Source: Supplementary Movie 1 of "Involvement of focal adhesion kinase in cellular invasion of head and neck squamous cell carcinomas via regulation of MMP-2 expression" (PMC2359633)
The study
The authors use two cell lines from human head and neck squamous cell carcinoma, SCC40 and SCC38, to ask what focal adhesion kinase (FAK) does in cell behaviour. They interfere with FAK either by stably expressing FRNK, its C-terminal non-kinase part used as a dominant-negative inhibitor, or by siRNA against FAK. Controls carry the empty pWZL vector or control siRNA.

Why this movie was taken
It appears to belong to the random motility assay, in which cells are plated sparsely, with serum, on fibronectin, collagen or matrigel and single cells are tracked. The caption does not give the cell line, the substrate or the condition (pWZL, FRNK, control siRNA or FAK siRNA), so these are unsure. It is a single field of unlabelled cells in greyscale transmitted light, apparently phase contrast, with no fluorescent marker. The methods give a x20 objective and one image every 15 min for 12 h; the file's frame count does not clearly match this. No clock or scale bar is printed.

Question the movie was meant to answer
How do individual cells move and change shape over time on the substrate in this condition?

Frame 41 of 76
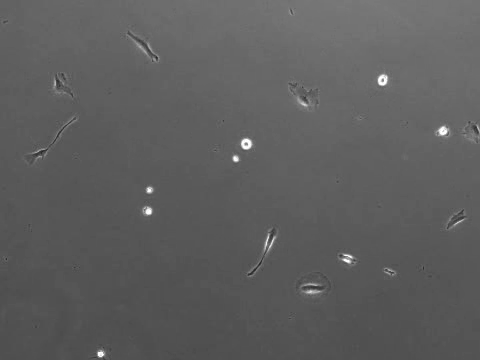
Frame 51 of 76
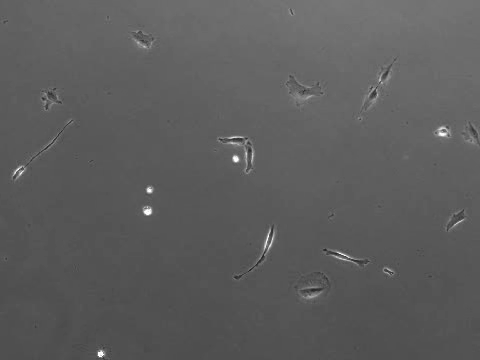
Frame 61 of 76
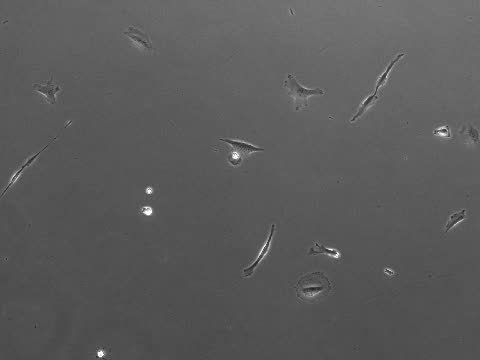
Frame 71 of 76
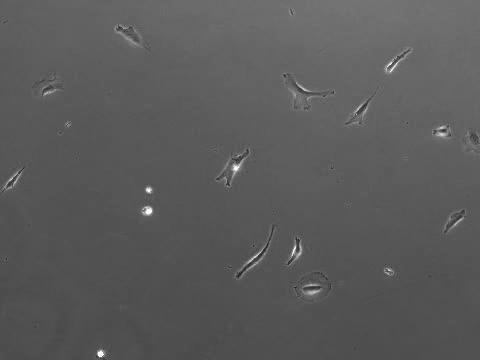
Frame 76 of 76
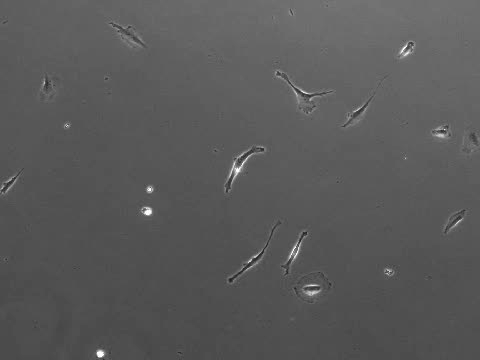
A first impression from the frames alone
A carcinoma cell wraps a long-stationary sphere, which then moves within its outline. Frames: the sphere keeps its place until a thin lamella curves around its far side at 61. The cell closes around it at 63, a round dark-centred area lies beside the bright spot at 65, and the spot shifts with the body to 76, becoming smaller and less regular. Established: epithelial and tumour cells can engulf dying neighbours. Inference: this may be efferocytosis or another cell-in-cell event, though the sphere could be carried on top.

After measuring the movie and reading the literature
Carcinoma cell closes around debris and moves it
In one event, a crawling cancer cell closed around a small bright ball, probably a dead-cell remnant that had lain still for hours, and the ball then shifted with it, but the film cannot show whether it was swallowed or only stuck to the surface.

Whether this cell swallowed the sphere cannot be tested: there is no z-stack, membrane label or death dye. What follows is one event in one movie.

Sparse carcinoma cultures contain dying cells; the paper's annexin assay reports survival of roughly 50-75%. The phase-bright sphere near the centre is probably such a remnant, though that is inferred. It stayed within about 1 px from frame 1 to 59. Of 76 frames 47 are distinct, fitting 15 min over 12 h, so it lay still for more than nine hours. The mother cell passed nearby without moving it, rounded and divided. The daughters drew together at 53-54, so the 'merged cell' may be two apposed cells.

A lamella then touched the sphere (57-59), was visible beyond its far side at 61, and at 62 the long cell had collapsed around it. The cell's area fell by about a third, and the sphere came within about 1 px of its centroid. As the cell re-extended, the sphere moved in continuous small steps to a point about 11 px away; a free sphere moved no more than about 2 px. Capture is well supported in this one event.

Several measurements speak against more. The claimed shrinkage fails: the image clips, includes cell halo, and varied as much while free. A score of dark cell edge around the sphere rose from 0-4 to 10-14, but its control was poor: one free sphere scored up to 8, and a sphere in movie 3 scored 5-14 before contact. From frame 69 the spot lies to one side of the spindle, as surface cargo would.

The sibling movies strengthen that rival. Complete closing repeats in 0 of 3. In movie 3 one sphere is touched, found near the nucleus, then protrudes outside the dark body. In movie 2 one wanders beside lamellae. In movie 4 a bright body appears on a cell and rides along. Movie 2 also shows a bright spot at a daughter-daughter junction, which may add to the last frames here. I put wrapping with adhesion at about 80%, and complete internalisation at about 35%.

The paper reports speed, ruffling and elongation, not uptake, and gives no condition, so nothing follows about FAK. Engulfment of dead neighbours by epithelial cells is established, as are cell-in-cell structures in head and neck carcinoma. This is at best a live glimpse of a known behaviour.

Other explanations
1. Surface-bound debris, held or carried on the dorsal membrane or lamella and not engulfed (about 45%, overlapping with 'capture'). For: in movie 3 a sphere is touched at about frame 11, is near the nucleus at 14, and at 25-28 protrudes outside the dark cell body; in movie 2 a sphere wanders up to about 21 px on or beside lamellae; in movie 4 a bright body appears on a spindle cell and rides along. Against: none shows the round collapse of main frames 62-65.
2. Chance overlap with a fixed sphere (about 8%). Against: the sphere moved about 11 px after more than 9 h fixed, a free sphere no more than about 2 px.
3. The late bright spot (73-76) is a halo at a waist or junction between two daughters that re-apposed at 53-54 (about 7% as the whole explanation; likely a contribution). For: movie 2 has a bright daughter-daughter spot from frame 46 without a visible prior free sphere. Against: the main track is continuous in steps below 5 px.
4. Entosis by a live inner cell: under 3%; the sphere was inert for more than 9 h and the outer cell made the movement.
5. Drift, splice or focus: rejected; the reference sphere is steady and repeated frames only duplicate time points.

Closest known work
Nearest, PMC7864402 (opened by passages): adherent living human cells engulf homotypic heat-killed cells in stages (attachment, early engulfing, engulfment, late entire engulfment). Same: attach-and-wrap of dead neighbours by non-phagocytes. Differs: immortalised or normal lines, fixed and stained, z-stacks, confluent layers.
PMC4609350 (opened by passages): cell-in-cell events in five head and neck SCC cohorts; same tumour type, but fixed tissue, with hardly any apoptotic inner cells.
PMC9280122 (opened by passages): review of cell-in-cell events in oral SCC.
PMC6695441 (opened by passages): non-professional phagocytosis in 21 normal lines; lists head and neck cancer among tumours with cell cannibalism.
Search results only, not opened: PMC8325834, PMC10453162, PMC9818278, PMC7648987.
Left as new: only one unstained live example in a sparse, migrating HNSCC culture, with internalisation unproven.

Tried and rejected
Size and brightness of the sphere as a test of digestion: clipped, halo-contaminated, and equally variable while free.
Sector score as a test of enclosure: control run in a check shows it is not specific (a free sphere up to 8; movie 3 sphere 5-14 before contact). Kept only as weak support.
Rigid co-movement with the cell centroid: inconclusive, offset about 1 px (62), 4 px (70-72), 7 px (75).
The cell mask joined sphere and cell before contact, so mask membership and depth were not used.
The second reference position in a check missed its sphere; automatic tracks in movies 2 and 3 were used only where crops agreed. A check returned no output and was rerun as a check.
A FAK effect: not testable, conditions unlabelled.

